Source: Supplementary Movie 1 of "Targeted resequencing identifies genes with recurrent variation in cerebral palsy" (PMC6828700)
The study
The authors sequence a panel of candidate genes in people with cerebral palsy, and test one candidate, AGAP1 (a regulator of endosomal trafficking), by knocking it down in zebrafish (Danio rerio, Tübingen strain) with a translation-blocking morpholino (MO) injected before the first cleavage. A standard control morpholino (CTRL MO) is used for comparison.

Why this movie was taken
It accompanies the description of larval form and response to touch. It appears to be a series of clips, each showing a larva on a pale background in transmitted light, with a printed label giving age and treatment. The first label reads 72hpf (hours post fertilisation) 1mM CTRL MO and the last 72hpf AGAP1 MO 0.5mM; labels between these were not seen. The paper gives 1 mM as 24 ng of morpholino. The dark pointed object in the last clip is probably the touching tool, but is not labelled. There is no fluorescent marker. Frame interval, playback speed and scale are not given.

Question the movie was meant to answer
How do larvae given control or AGAP1 morpholino look, and how do their body and tail move when touched?

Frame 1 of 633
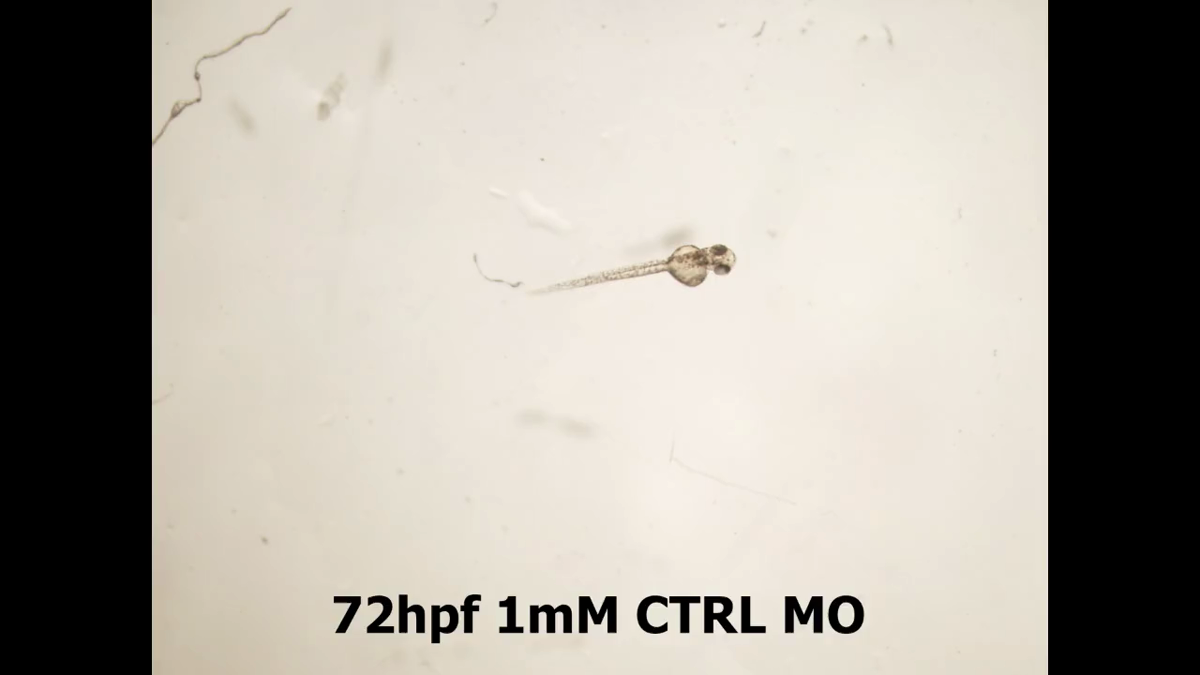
This control larva is resting with its body almost straight. At three days it should already carry a working touch-escape circuit. In zebrafish of this age, trigeminal neurons sense touch on the head and Rohon-Beard neurons sense it on the trunk and tail. They excite hindbrain reticulospinal cells, including the Mauthner cells, and spinal interneurons; motor neurons then contract the muscle of one side while the other is inhibited, bending the body before alternating strokes drive it away.

The experiment asks whether this chain, and the body that carries it out, develops properly when AGAP1 protein is reduced. AGAP1 switches off Arf GTPases and works with the AP-3 coat in endosomal sorting, so its loss could disturb delivery of membrane proteins in growing neurons. The control morpholino accounts for injection and oligonucleotide load.

Development looks on course here: both eyes are pigmented, melanophores spot the head and line the trunk, the tail tapers without a curl, and the remaining yolk still bulges on either side of the trunk, as expected before feeding begins. No touching tool is in view, so this is posture before any visible stimulus. One still frame cannot show whether the circuit responds.

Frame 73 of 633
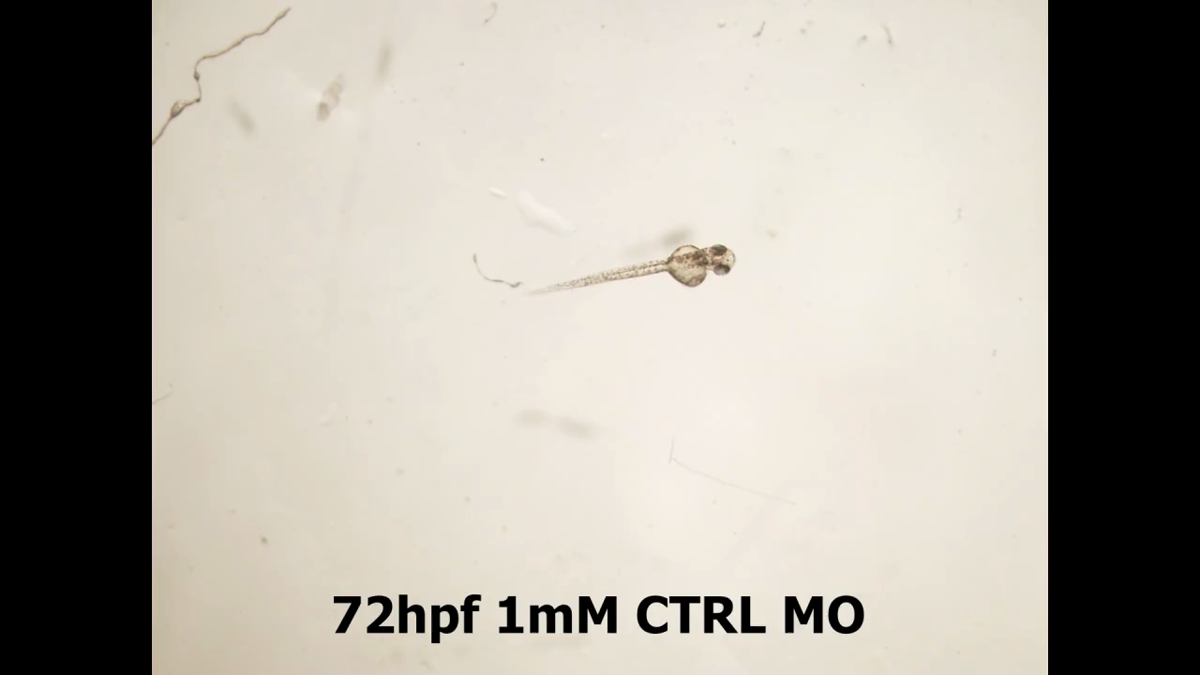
The control larva stays at rest: its head, trunk and tail tip keep the same position and heading in every frame sampled, and no tool approaches. This stillness is probably normal. The spontaneous coiling of the first day, driven by electrically coupled spinal neurons, has faded long before three days, and sustained beat-and-glide swimming usually becomes frequent only around day four. In between, the spinal swimming network is largely silent unless touch or descending hindbrain input excites it. A twitch that ended in the same pose could fall between samples, but a swim bout would almost certainly have displaced the body.

The larva also stays upright, with both eyes visible from above. That fits working balance, although a body supported by the dish could hold this pose passively. The interval therefore gives a quiet baseline against which any touch-evoked bend would stand out; it does not yet test the escape circuit.

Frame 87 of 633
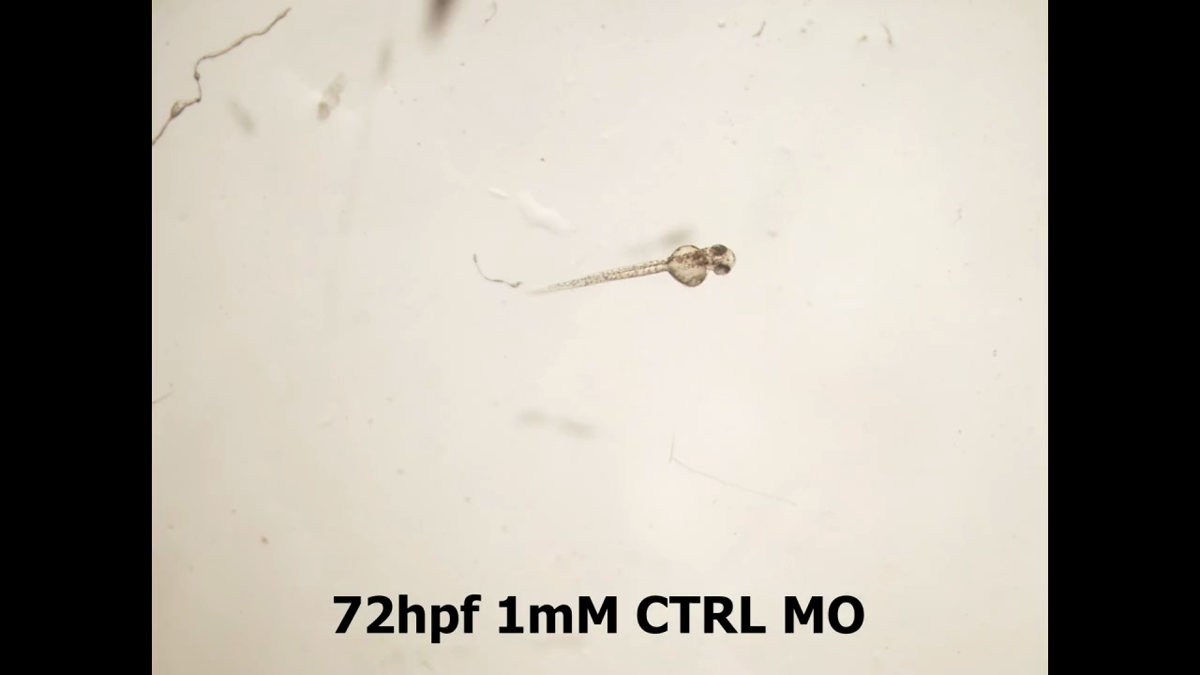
The control larva does not react as the tool passes across its trunk and yolk: its head, trunk and tail tip keep their place when the tool first appears beyond the head, when it lies over the body, and when it has withdrawn to the tail side. Because the tool is strongly blurred while the larva stays sharp, it lies at another depth, probably above the larva, so the skin was probably not touched. The likeliest reading is that Rohon-Beard and trigeminal endings were not pressed hard enough to fire the escape circuit; this is not evidence of a failed touch response. Only three distinct views cover the pass, so a brief twitch that ended in the same pose could have been missed.

The tool could also have given visual or water-movement cues, yet no escape follows. In other work, startle to sudden dimming is only just emerging around three days, and looming-evoked escapes become reliable later, as retinotectal wiring matures. Lateral-line hair cells are present by now, but any flow here was probably too weak to trigger the Mauthner cells. Touch still awaits a test.

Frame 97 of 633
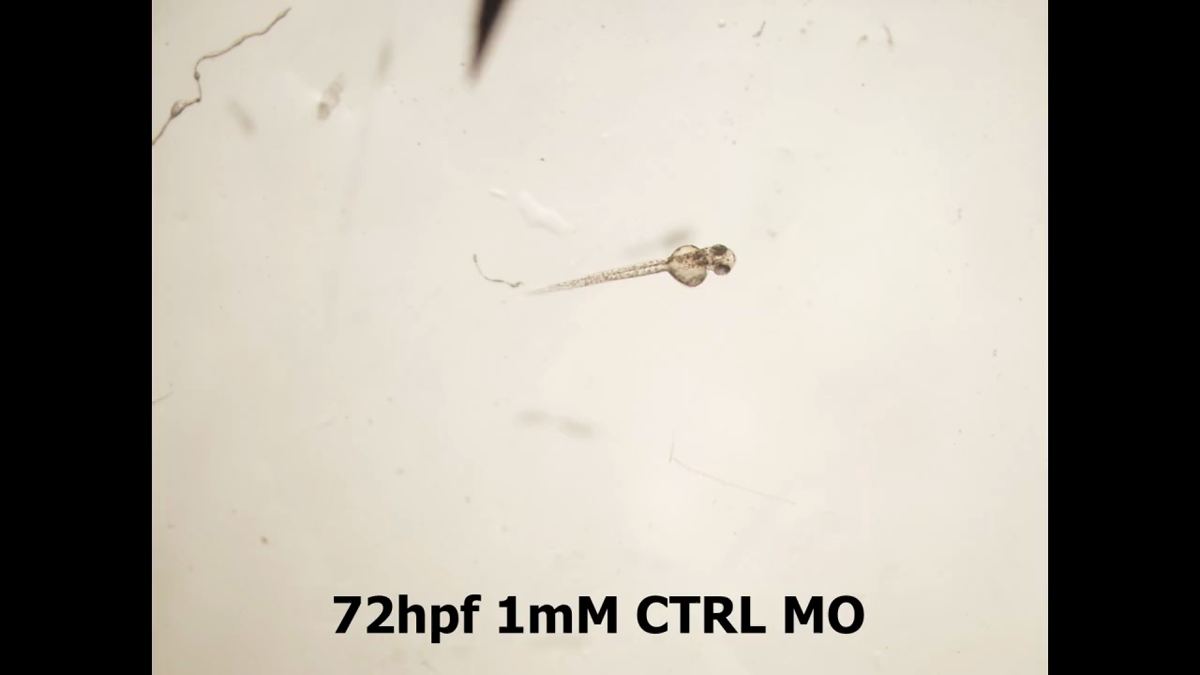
The control larva is still at rest, with head, yolk-bearing trunk and tail tip unmoved as the tool comes further into view. The tool's tip is still about a body length from the tail, so touch neurons in the skin have had nothing to detect. Its outline is crisper than during the first pass, suggesting that it has been lowered closer to the larva's depth, probably in preparation for a real touch.

No late reaction to that first pass appears either. In other work, touch-evoked escapes begin within tens of milliseconds of contact, because the path from sensory neuron through hindbrain to motor neuron has few synapses. The continued quiet therefore supports the earlier reading that the first pass never brought the escape circuit to threshold, rather than that a response was delayed. Any water movement from the returning tool is also insufficient to set off a visible escape.

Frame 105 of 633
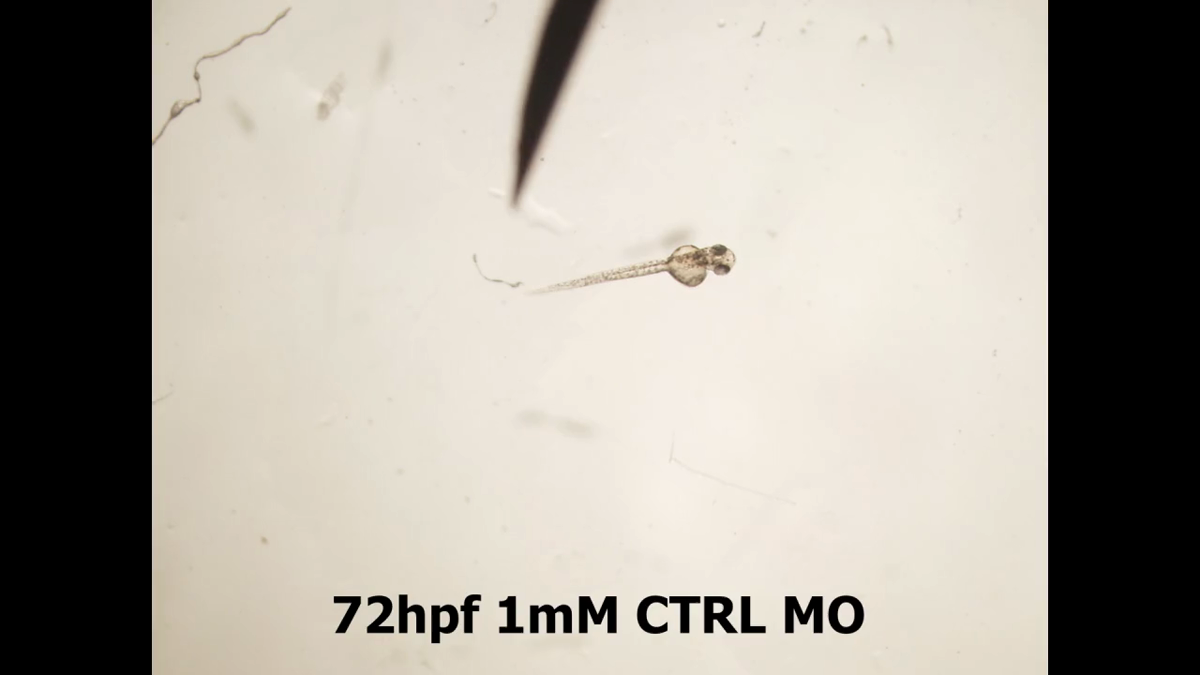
The control larva is still at rest, its head, trunk and tail tip unmoved, while the tool closes to less than half a body length from the tail and then slows. A clear gap remains between tip and tail, and the tool may still be above the water, so the touch neurons have not been pressed and the quiet says nothing against the escape circuit. The thread lying by the tail tip does not shift either; unless it is stuck to the dish, the approach is stirring little water there, so lateral-line hair cells probably receive only a weak stimulus.

The approach suggests that the tail will be touched, which would test Rohon-Beard input rather than trigeminal input. In other work on larval zebrafish, tail stimuli drive fast escapes through the Mauthner cell alone, whereas head stimuli also recruit its segmental homologues in the hindbrain (PMC8503961). A touch here would therefore send the signal up the length of the spinal cord before a command returns to the trunk muscle.

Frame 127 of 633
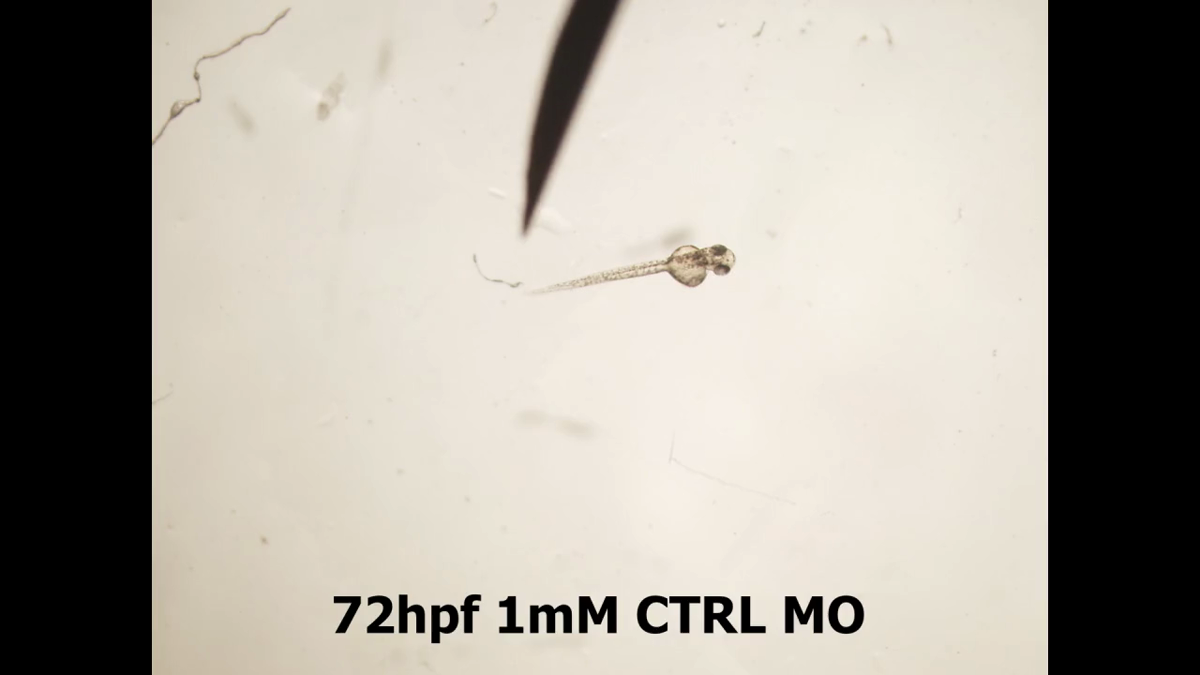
The control larva has still not been touched and does not move: its head, trunk and tail tip hold their place while the tool creeps in small, fairly even steps to about a quarter of a body length from the tail. Rohon-Beard endings branch within the skin and respond when it is deformed, so with a clear gap between tip and tail they have no reason to fire.

The nearest sensors that could detect the tool without contact are the lateral-line hair cells toward the tail tip, but such a slow advance, possibly still above the water, probably makes too little flow to drive an escape. The larva is not pushed or drifting either, so its stillness remains a clean baseline: a sudden bend at contact would point to its own muscle contracting, while a slow shift in step with the tool would suggest passive pushing.

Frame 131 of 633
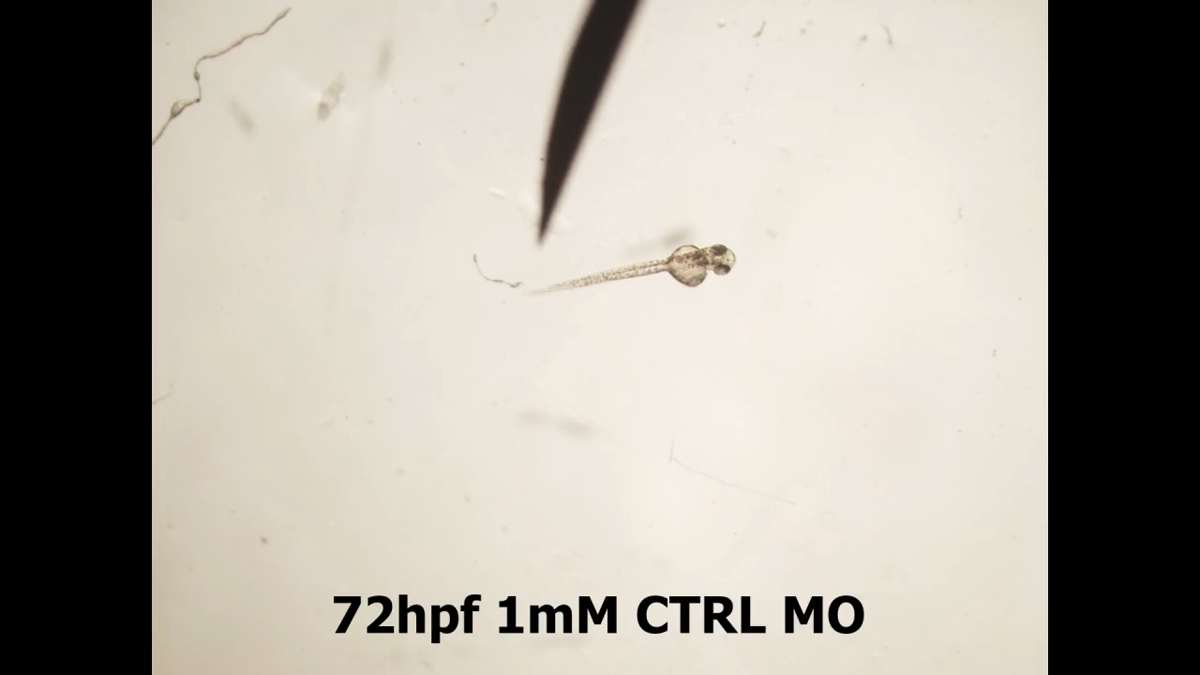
The control larva remains at rest and untouched: its head, trunk and tail tip hold their place while the tool edges a little closer and slightly headward, leaving a gap of just under a quarter of a body length beside the end of the tail. With that gap still open, Rohon-Beard endings have not been deformed, so the escape circuit is still untested.

The tool now lies to one side of the tail rather than behind it. If it goes on to make contact here, it would probably excite touch neurons on that flank first. In other work on zebrafish, a physical touch on one side drives a first turn to the opposite side (PMC4904276), because the sensory signal crosses through commissural spinal interneurons and the Mauthner axon crosses in the hindbrain. An initial bend away from the tool would therefore fit an active reflex, though a push could also move the tail that way at first.

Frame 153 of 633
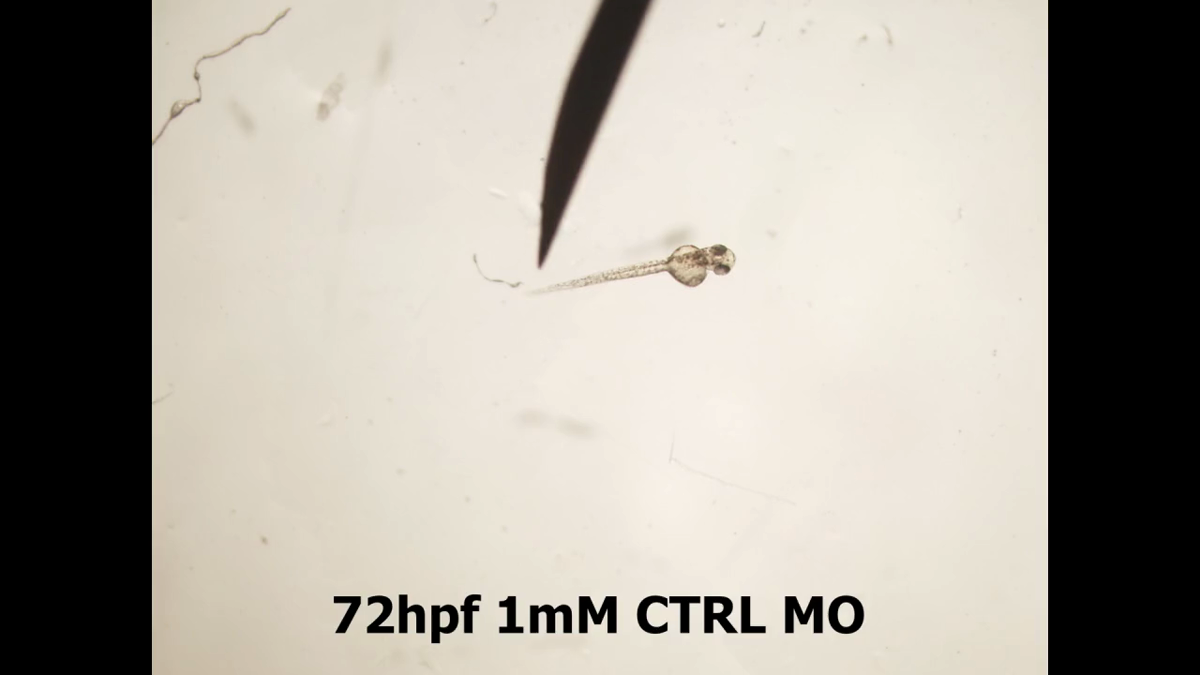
The control larva stays at rest, and its touch circuit is still not engaged: head, trunk and tail tip hold their place while the tool works closer in small steps, one of them a slight shift tailward, halving the gap to about an eighth of a body length from the end of the tail. The tip also sharpens, so it has come nearer the larva's plane of focus, although nothing yet shows that it has entered the water. The transparent tail fin could hide an earlier contact, but from above this median fin is seen edge-on and should not reach sideways to the tool.

The lack of response even at this range suggests that a slow, nearby object is not enough to trigger escape, and that skin deformation will be needed. In zebrafish of this age, Rohon-Beard neurons still supply much of the trunk and tail skin, while dorsal root ganglion neurons are adding their own endings, so a touch could recruit both.

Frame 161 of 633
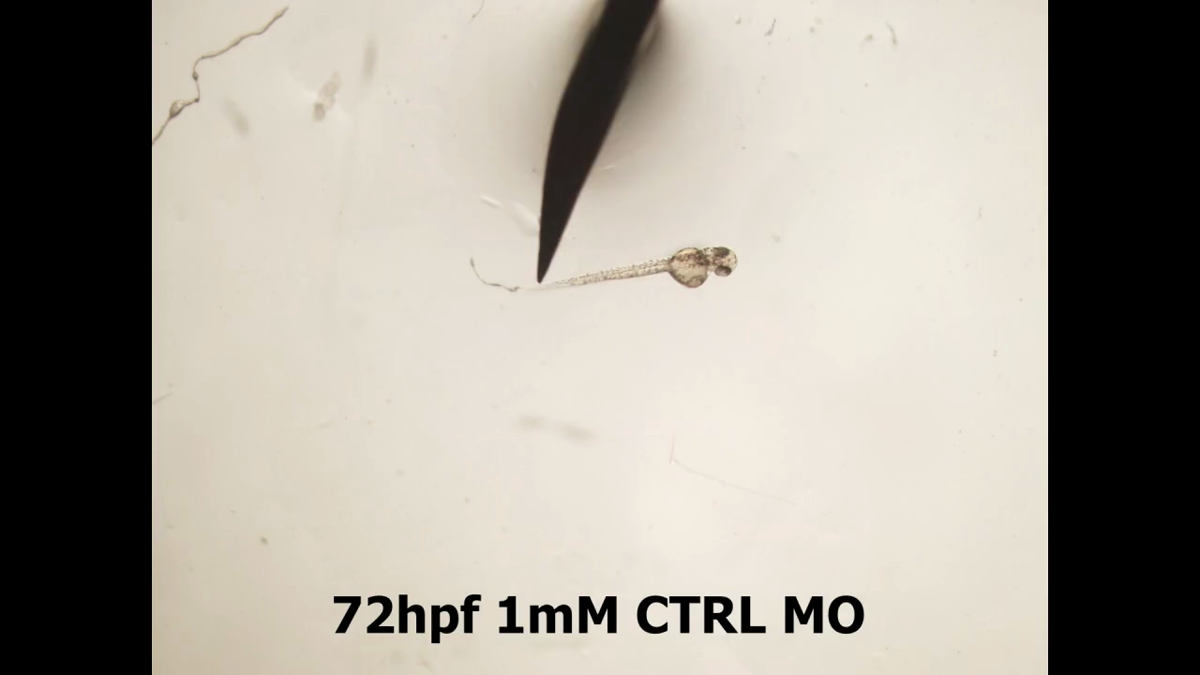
The control larva tips slightly about its long axis but makes no escape bend. The eye on the side away from the tool turns more toward the viewer, while the trunk stays straight and the heading barely changes. This begins as a dark halo appears around the tool, probably the meniscus formed as it breaks the water surface. Displaced water probably rolled the larva passively; a weak muscle twitch is less likely but not excluded. Light bending at the curved surface shifts the whole scene a little, but would not by itself turn one eye outward.

The larva stays tilted rather than swimming upright. At this age that can be normal: the swim bladder is usually not yet inflated, and resting larvae often lie on their sides.

The tip then closes to the margin of the tail near its end. Contact with the transparent fin is possible but not clear, so sensory endings there may only now be reached, and the circuit remains untested.

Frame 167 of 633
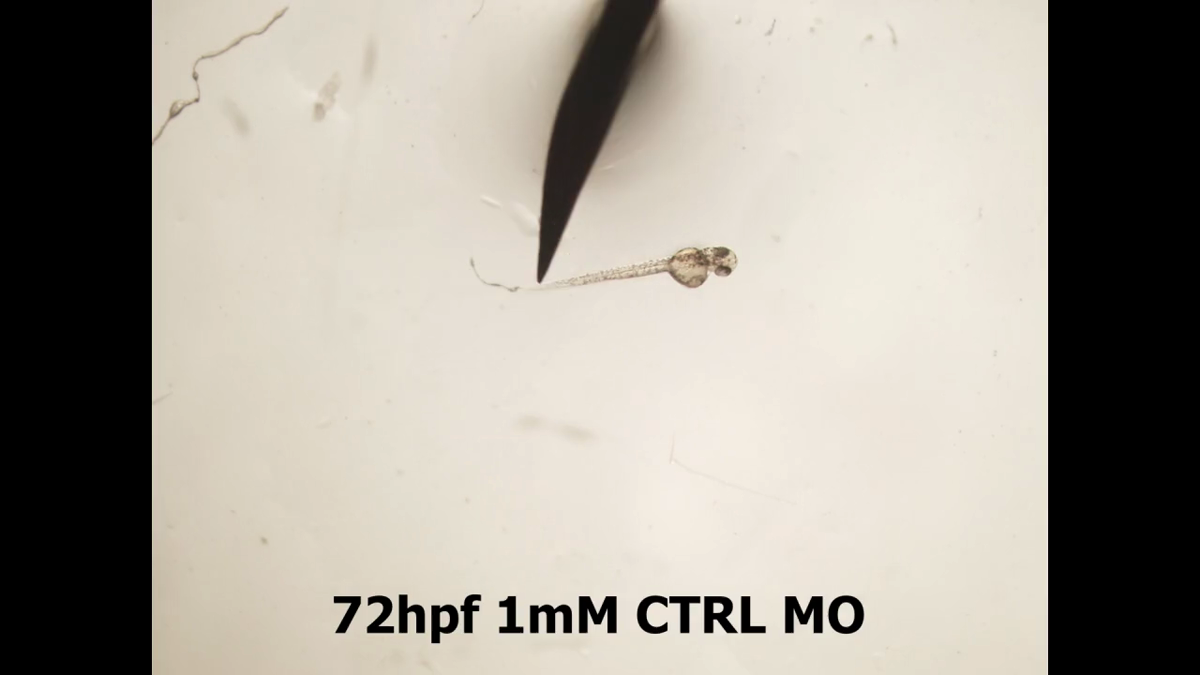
The control larva cannot be followed any further here, because this short interval holds a single view of it repeated: its unchanged head, trunk and tail tip, and the tool beside the end of the tail, are not evidence that either held still. What that view shows is that no escape bend is under way although the tip lies at, or very near, the margin of the transparent fin. If it does touch the fin, the stimulus was probably still too weak or too local to bring the escape circuit to threshold. Touch neurons respond to deformation of the skin, so a firmer push should be a better test.

The same limit applies to the slight roll, with the eye on the side away from the tool turned toward the viewer. Whether it is lasting, as passive tipping would be, or is about to relax, as after a brief twitch, cannot be judged. A larva resting on the dish can lie like this without any balance defect.

